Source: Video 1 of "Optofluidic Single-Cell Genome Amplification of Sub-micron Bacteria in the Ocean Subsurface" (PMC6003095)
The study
The authors concentrate Sargasso Sea plankton, inject a small volume of the suspension into a microfluidic chip, pick single cells by eye, move them with a 976 nm infrared optical trap into reaction chambers on the chip, and amplify and sequence their genomes.

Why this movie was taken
It documents the individual cell sorted for one single-amplified genome, E01.OSU.003 (E01-9C-26 group, Gammaproteobacteria; identity assigned later from sequence). The sample came from 250 m depth and was stored frozen before sorting. The operator preferred sub-micron cells. A single greyscale view, apparently phase contrast (the inverted microscope had combined phase-contrast/fluorescence optics); no fluorescent marker is mentioned for this movie. The caption places the sorted cell at the center of the frame; the other objects and the horizontal line are not identified. No clock or scale bar is printed; frame interval and pixel size are not stated. Of 191 frames, only about 89 are distinct, so many are repeats.

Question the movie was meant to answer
What does the object chosen for sorting look like, and how does it behave compared with its surroundings?

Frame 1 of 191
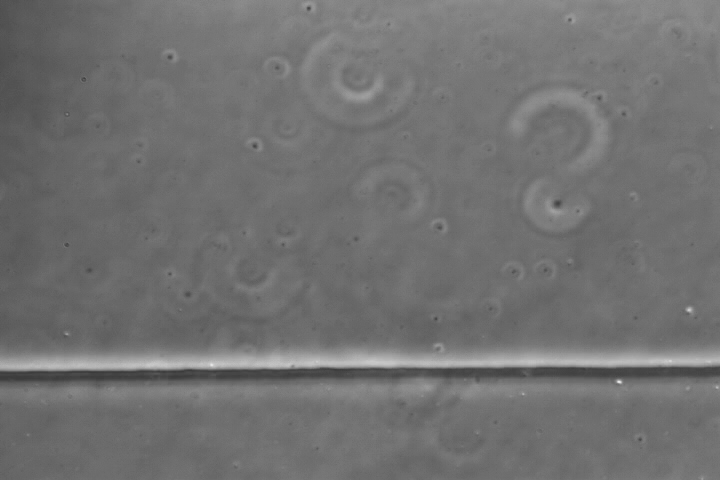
This is a suspension of Sargasso Sea plankton from 250 m, where sunlight is very dim and most microbes are tiny, free-living bacteria and archaea. Each cell is a membrane-bound packet of protein, nucleic acid and ribosomes. That packed cytoplasm is optically denser than seawater, which makes a cell phase-dark without a label and also lets an infrared trap pull and hold it. Small size gives a large surface for its volume, which in general helps cells scavenge scarce nutrients. Here one cell is to be isolated so that its few femtograms of DNA can be amplified. The movie asks whether that object looks and moves differently from its neighbours.

At the start, the chamber holds many well-separated compact dark specks, some with a bright halo, consistent with small cells but also with detritus. A compact, nearly round, phase-dark body lies close to the center, about as dark as the paired specks nearby, and is the candidate for the sorted cell, though one frame cannot confirm it. Broad rings are probably particles far out of focus, so their width is not cell size. The long edge is probably a chip wall. Freezing may have left cells inactive or damaged; neither viability, swimming, Brownian motion nor trapping can be judged yet, and the Gammaproteobacteria identity comes only from later sequencing.

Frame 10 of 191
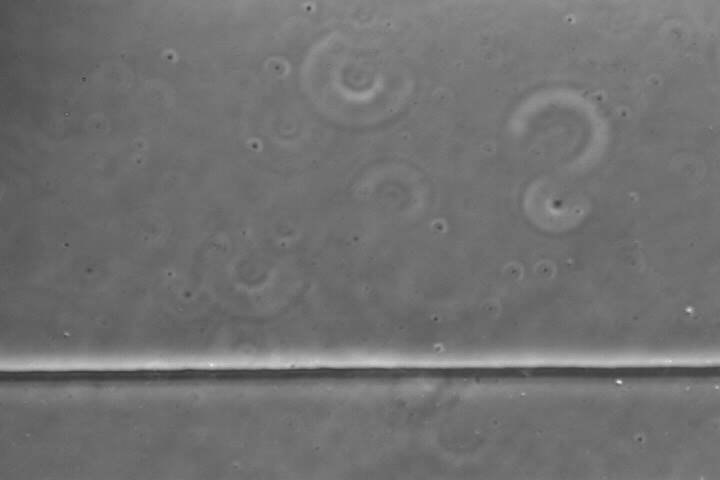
The candidate cell near the center is being held still, probably by the infrared trap. It stays within a small fraction of its own width, no more than the specks around it. A free cell should not do this: Brownian diffusion of a 1 µm bacterium is about 0.45 µm²/s [PMC8401815], so a sub-micron cell should wander more than a micrometre in a second as water molecules strike it unevenly. A brief contact with the chip surface is the main alternative, and a very short interval would hide motion. In two companion movies of sorted cells, however, the cell also begins motionless at nearly the same point in the microscope's view. Three cells are unlikely to stick at one point by chance, whereas a fixed trap would place them there.

The other specks keep their places relative to the chip edge and to one another, and nothing swims or streams past. Many are probably attached cells or debris, so my first picture of a free suspension needs correcting. The broad rings differ in a companion movie, so they belong to this chip rather than to the optics. Stillness does not show whether any cell is alive.

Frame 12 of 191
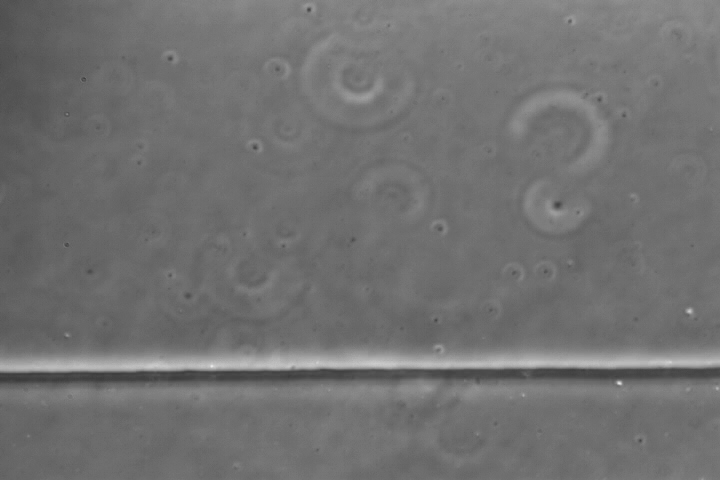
The candidate cell near the center begins to move, probably because whatever held it has let go. It shifts sideways by a little over half its own width relative to the nearby specks, which keep their spacing and share only a slight common shift with the wall, as expected from the stage. A change of focus comes at the same moment, so the operator was acting on the microscope, and switching off or moving the trap is a plausible cause. In the two companion movies the cell likewise changes abruptly from motionless to wandering. No beam is visible, so a contact breaking from the surface remains possible.

Once free, a sub-micron cell is jostled by uneven collisions with water molecules, which needs no living metabolism. Bulk flow is less likely because nothing else streams along with it. The dark outline looks slightly elongated and tilted, but a tiny stationary speck now lies almost against the cell, so this is poor evidence for a rod. One step does not show swimming or viability.

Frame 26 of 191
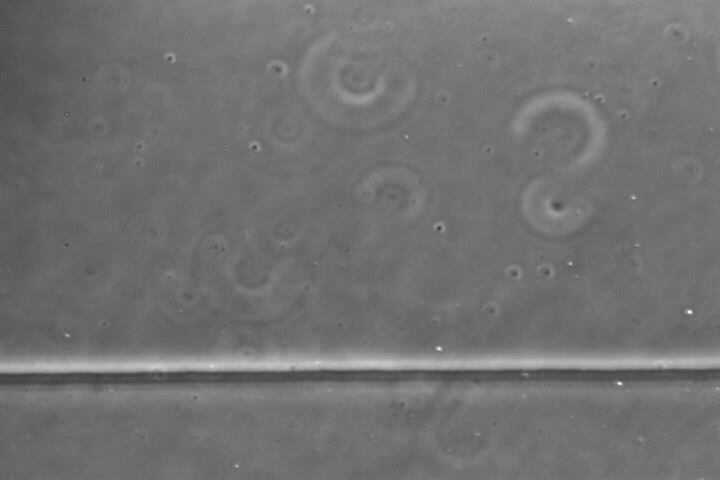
The candidate cell near the center keeps wandering in the water while its neighbours hold still, so it is clearly unattached. It jitters forward and back, with steps of roughly half its width or more, and ends between two and three of its own widths away, mostly toward the chip wall. Thermal collisions explain such irregular steps without a flagellum. Weak local drift or a residual pull could add to the trend, and no swimming-like dash is seen.

The cell then becomes pale, but it can still be made out as a small dark body against a diffuse fixed shadow. Specks across the field brighten or sharpen at the same time, so the focal plane has shifted, and the fading is no sign of lysis or departure. The brightening likewise reflects depth rather than physiology. A few sharp specks barely respond to the refocus and also appear at the same places in a companion movie, so they are dirt in the optics; those that respond probably sit in the chip at various depths.

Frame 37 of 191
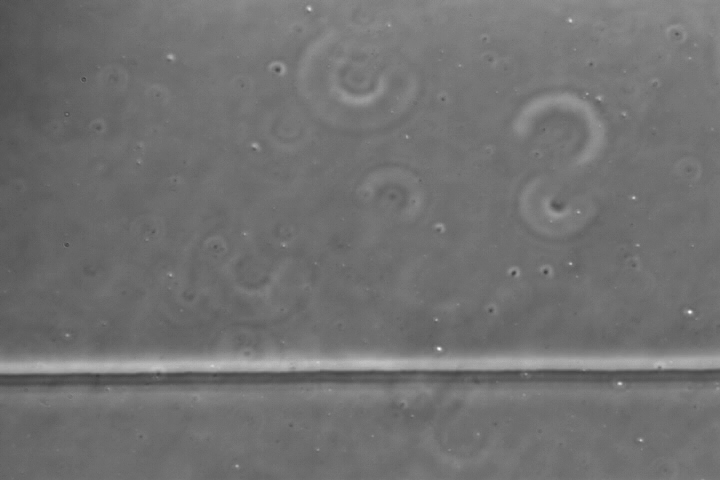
The candidate cell near the center is still in the water and still drifting slightly, although its image is weak. Its small dark body shifts by one to two of its own widths, mainly away from the paired specks, while the other specks hold their spacing from one another and from the chip wall. Brownian motion is enough to explain this. A diffuse fixed shadow lies behind it, so its exact position is less certain here, but it has not burst, swum off or been carried away.

After a steady stretch, some dark-centred specks turn pale while others, including a neighbouring pair near the wall, darken and sharpen. Such opposite changes fit a shift of focus through objects at different depths, not cells swelling, leaking or changing their content together. Dark and bright specks therefore need not be different kinds of microbe: one cell can look either way depending on depth. The few specks that do not respond are dirt in the optics.

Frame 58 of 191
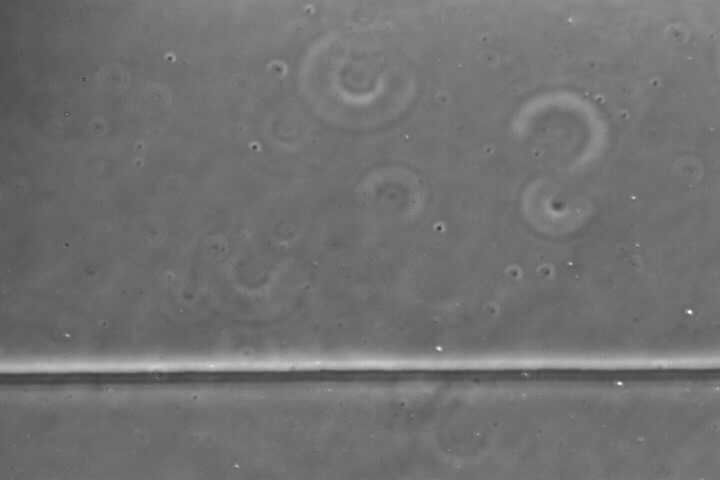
The candidate cell near the center keeps jittering in place rather than disappearing. As a weak dark body over a fixed shadow, it moves to and fro by about its own width and ends roughly one width farther from the paired specks, while the attached neighbours hold their positions. A to-and-fro path of this kind is what thermal collisions give an unattached cell; it shows no dash and no sustained pull. The low contrast makes individual steps uncertain.

The refocusing seen earlier finishes, pauses and then runs in reverse. The neighbouring pair near the wall pales and softens, while several specks farther from the wall regain dark centres. A cell that had burst or leaked its cytoplasm would not be expected to recover its density, so this return strengthens the view that depth, not physiology, set the earlier contrast. The pair also keeps its spacing, as expected if both are held to a surface; free sub-micron cells would probably have diffused apart or together. Viability remains unknown.

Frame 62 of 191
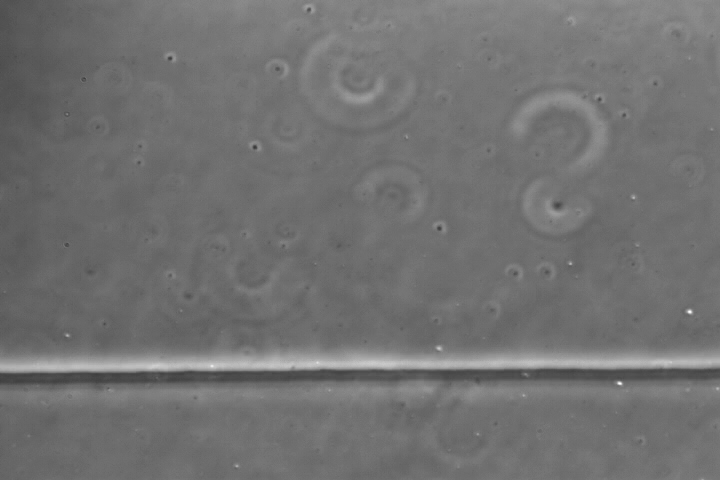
The candidate cell near the center makes another small move, about its own width back toward the paired specks' side, and its dark body becomes slightly clearer. The other specks keep their spacing from one another and from the chip wall, so this is the cell's own displacement and not flow or stage movement. A reversal after its earlier shift the other way suits Brownian motion and needs no flagellum.

The refocusing continues gradually in the same direction. The neighbouring pair near the wall stays pale and ringed. A bright point just inside the wall dims and a tiny speck beside it softens, while a larger speck farther from the wall keeps a compact dark core. These differing responses in place again fit attached objects at several depths better than cells lysing or swelling. They also mean that a speck's apparent size at any one focus is a poor guide to whether it is a sub-micron cell. Viability remains unresolved.

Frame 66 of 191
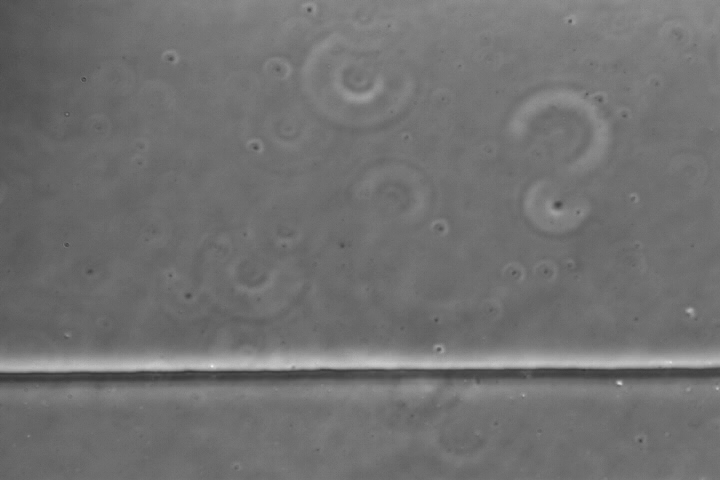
The candidate cell near the center sharpens into a compact, phase-dark body, which fits intact, dense cytoplasm at about the depth now in focus. It darkens steadily and nearly doubles in contrast, returning to about the darkness it had at the start. On the way it steps about its own width toward the paired specks' side and then partly back, as an unattached cell jostled by water molecules would. It can be followed as one object through its pale phase, so this is very probably the same cell that moved earlier, and its recovery argues against lysis.

Several specks on the far side of the candidate from the paired specks also darken. The pair and the bright point beside it soften or turn into rings. The operator has therefore probably refocused to the candidate's depth; a cell moving in depth alone would not change its neighbours. Neither trapping nor swimming is indicated, and viability cannot be read from contrast.

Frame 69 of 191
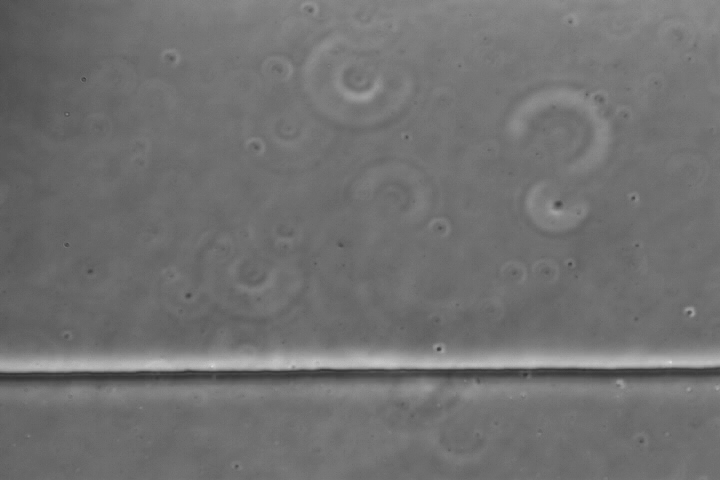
The candidate cell near the center stays almost in place, moving by less than its own width while its dark body becomes slightly paler and less compact. An intact cell that is tilting, or jostled a little by Brownian motion, could look like this, but so could the continuing focus change, so neither loss of cytoplasm nor swimming is indicated.

The attached microbes and particles again hold their spacing. The paired specks spread into fainter rings, while the small speck beside them and others farther along the chamber darken into compact bodies. A bright particle near the wall gains a dark center, direct support for one object looking bright or dark with depth. Because focus keeps moving as the candidate softens, my suggestion that the operator had settled on its depth now looks premature. A tiny dark speck also becomes visible between the candidate and the wall, probably another small cell or particle coming into focus. Trapping and viability remain unresolved.

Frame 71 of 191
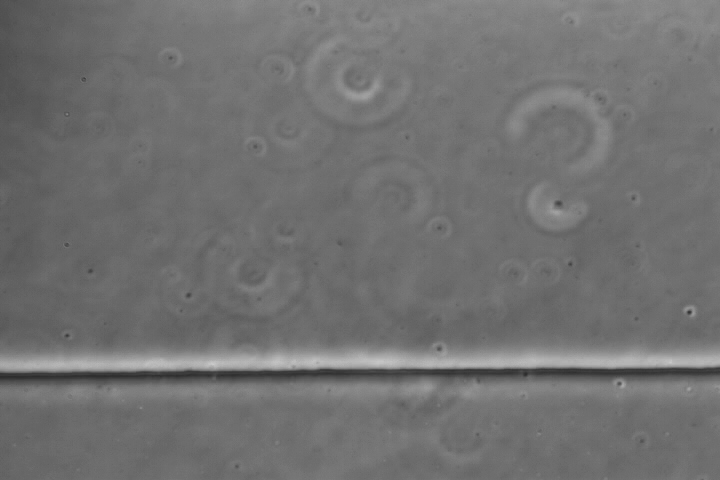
The candidate cell stays near the center, moving by less than half its own width, and its body pales while remaining a small dark spot. Intact cytoplasm starting to leave the focal depth explains this more simply than leakage or lysis, because many attached neighbours change in the same interval without losing their spacing. The paired specks widen into still fainter rings, the speck just inside the wall loses contrast, and a bright particle just beyond the wall develops a dark center.

The focal plane is therefore still travelling in the same direction, now past the candidate. Independent vertical diffusion could add to the fading, but it cannot explain the neighbours. A few tiny sharp specks far from the candidate hardly respond, which again suits dirt in the optics. The candidate shows no swimming, and its small sideways displacement cannot distinguish trapping from adhesion or a short interval.

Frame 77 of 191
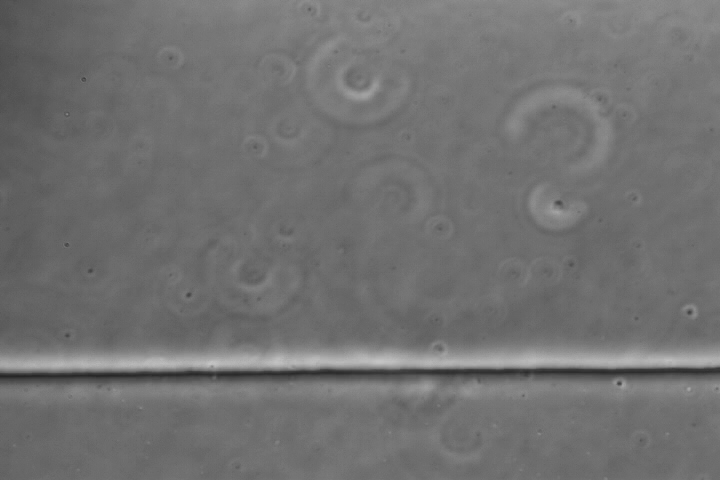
The candidate cell near the center fades further as its depth is left behind, and its image inverts: a small bright dot appears with a dark flank on the side away from the wall. Attached neighbours have shown the same switch between dark and bright at other depths, so this is how dense, intact cytoplasm looks well out of focus, and the cell has not gone. Its position is blurred, with no offset clear enough to count as swimming or a trap pull. Most of the change comes early; the field then stays nearly constant, so focus has probably paused.

The attached objects again argue against lysis. The speck beside the pair pales, as does the one just inside the wall, and the pair remains faint. Meanwhile several tiny dark specks sharpen at this depth and then keep their places, so they are probably small cells or debris held on a surface rather than freely diffusing plankton. Being small and dark therefore does not single out a sortable cell; the candidate's sideways motion remains its most distinctive behavior.

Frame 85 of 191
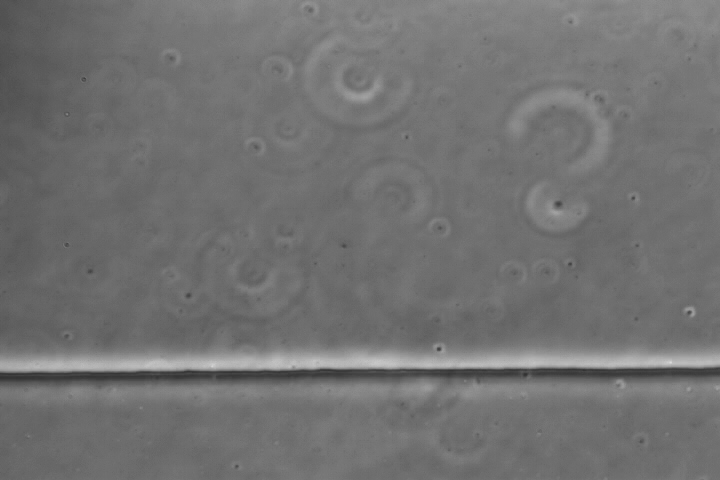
The candidate cell near the center regains a compact, phase-dark body, so its fading was indeed a matter of focus and its dense cytoplasm was not lost. It begins to darken partway through the interval and is sharpest at the end, when it is as dark as at the start of the movie. It reappears within about its own width of where it faded. Because the blurred image had a bright dot and a dark flank side by side, no step toward or away from the wall can be read from this, and the outline is compact rather than clearly rod-shaped.

The neighbours show that focus has turned back, mostly late in the interval: specks beside the pair and just inside the wall regain dark centers, while the bright particle beyond the wall loses its own. The candidate's recovery alongside them suggests it has stayed near the same depth, but this cannot separate free diffusion from trapping or show viability.

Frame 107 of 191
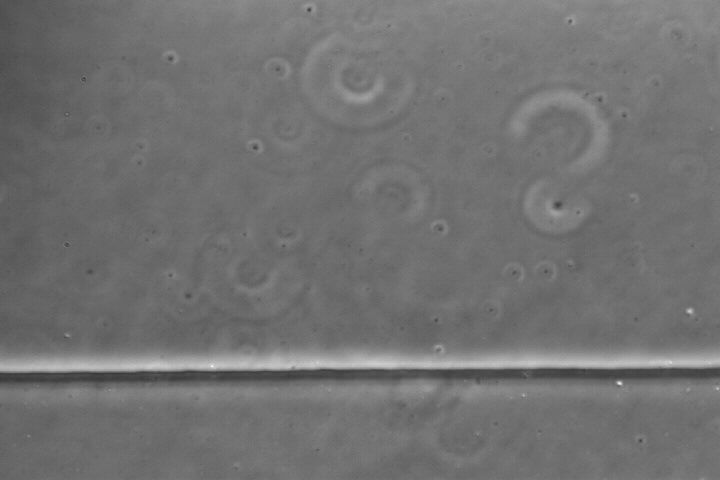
The candidate cell makes its largest excursion so far, moving three to four of its own widths toward the side with the paired specks and slightly toward the wall. It stays visible throughout and moves in irregular small steps, while its attached neighbours keep their places. Brownian motion supplies such jitter, but the steps here mostly share a direction, so slow local drift or a weak pull becomes more plausible; no flagellar dash is seen. It looks elongated partway through, but mainly while passing a tiny stationary speck, so this is weak evidence for a rod.

Focus moves early and late but pauses between. During the pause the attached specks keep their contrast, yet the cell pales by nearly half. It has therefore probably moved in depth by its own motion, as a free cell would; a focus change cannot explain it, and lysis is less likely than vertical diffusion but is not excluded by this fading alone. Late in the interval the pair sharpens further while the speck beside it softens, as in earlier refocusing. Viability remains unknown.

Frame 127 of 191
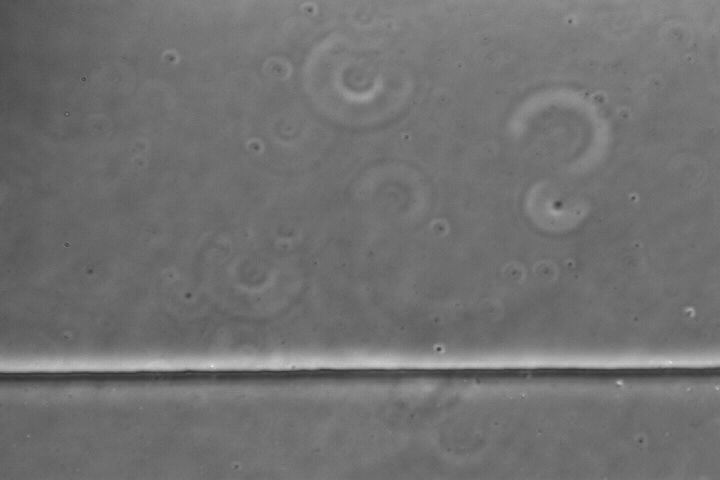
The candidate cell near the center continues to wander, now as a small, weak dark body. It ends about two of its own widths farther toward the paired specks' side, with most of that travel late in the interval, while a tiny fixed speck that it left behind and the other attached objects stay put. It passes close to a second fixed speck, which makes its exact position briefly uncertain, but it emerges beyond its earlier place. Brownian motion explains the steps; the repeated direction leaves room for slow drift or a weak pull.

Attached neighbours are steady at first, then change gradually in place, as expected when focus reverses once more. The pair loses some core contrast, while the speck beside it darkens and those near the wall regain dark centers. Even while focus is steady the cell stays pale, which suits a free body lying off the focal depth. Objects that recover their density repeatedly are not lysing, but whether any cell is alive remains unknown.

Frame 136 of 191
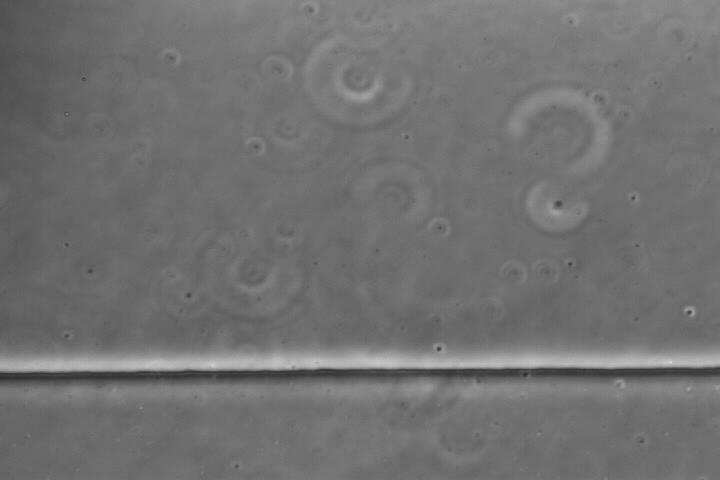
The candidate cell near the center moves one to two of its own widths farther toward the paired specks' side and slightly away from the wall, while its attached neighbours keep their places. It first darkens into a compact body almost as dense-looking as at the start of the movie, then pales again. The early darkening may partly reflect focus, which is still moving. The later paling comes while the attached specks are nearly constant, so the cell has probably shifted in depth on its own. Motion both sideways and in depth is what Brownian collisions give a free sub-micron cell, without flagella. A further shift in the same general direction is still compatible with slight local drift or a weak trap pull.

The attached objects show focus moving in the same direction, mostly early, then nearly pausing. The bright particle on the chamber side of the wall, beyond the pair, gains a dark center and a compact dark speck emerges at the wall, while the pair softens slightly. These changes in place again give no sign of lysis; viability remains unresolved.

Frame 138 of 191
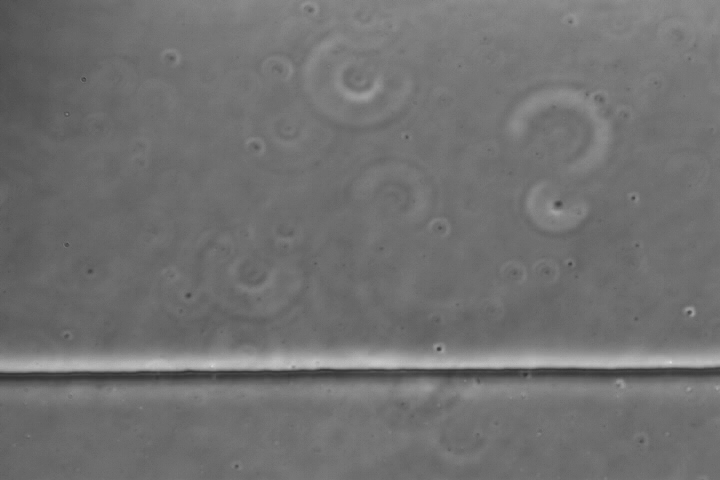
The candidate cell near the center makes another small move, by a little under its own width, toward the paired specks' side and slightly away from the wall. The attached specks stay in place, including an equally tiny one close by, so the cell itself is moving rather than the stage, and small size alone does not make an object mobile here.

Successive intervals have now carried it in roughly the same direction. Brownian steps can line up by chance, but slow local drift or a weak trap pull becomes somewhat more plausible; nothing looks like a flagellar dash. The cell keeps the same moderate darkness, and most neighbours, including the pair and the dark speck beside it, also look almost unchanged, so there is no sign of a further change in depth here. Viability remains unknown.

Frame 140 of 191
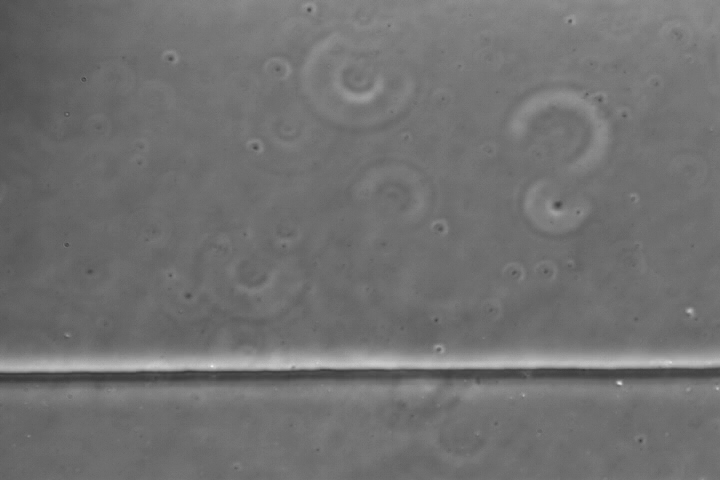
The candidate cell stays in view near the center through an abrupt change of focus. It shifts by about its own width, mainly away from the wall, and its darkness hardly changes. Such a step is ordinary for a free cell jostled by water molecules.

The attached microbes and particles show the focus reversing much faster than in the gradual changes before it. The paired specks regain dark cores while the speck beside them collapses into a faint ring. The bright particle beyond the pair loses its dark center, the compact speck at the wall nearly vanishes, and a small dark body sharpens inside a broad ring. All keep their places, so neither flow nor lysis is indicated. The cell's steadier contrast shows that it does not lie at the depth of any one of these neighbours; it probably sits where the old and new focal planes blur it about equally, though coincident vertical motion could do the same. Viability remains unknown.

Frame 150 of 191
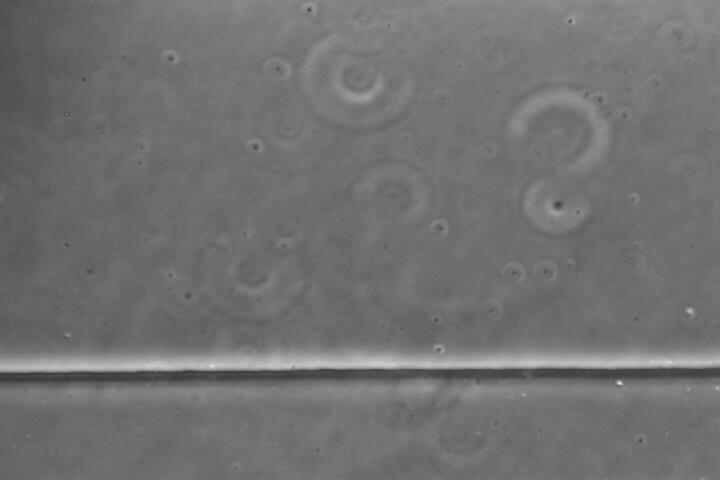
The candidate cell is the only object in the whole field that is clearly moving, and because focus is nearly constant this is the cleanest view of its behavior so far. It jitters back and forth by about half its own width between distinct frames and ends within one width of where it began. Its darkness also rises and falls while the attached specks keep theirs, as expected if it bobs slightly in depth. Irregular, reversing motion of this kind is the signature of Brownian collisions on an unattached sub-micron cell; it shows no sustained run, and a tight trap would have held it as still as its neighbours.

The paired specks keep their dark cores and spacing, and the small dark body within the broad ring keeps its form. These objects are therefore held on a surface: if they were free and of similar size, they should have moved as the candidate does over the same frames. The motion needs no metabolism, so viability remains unknown.

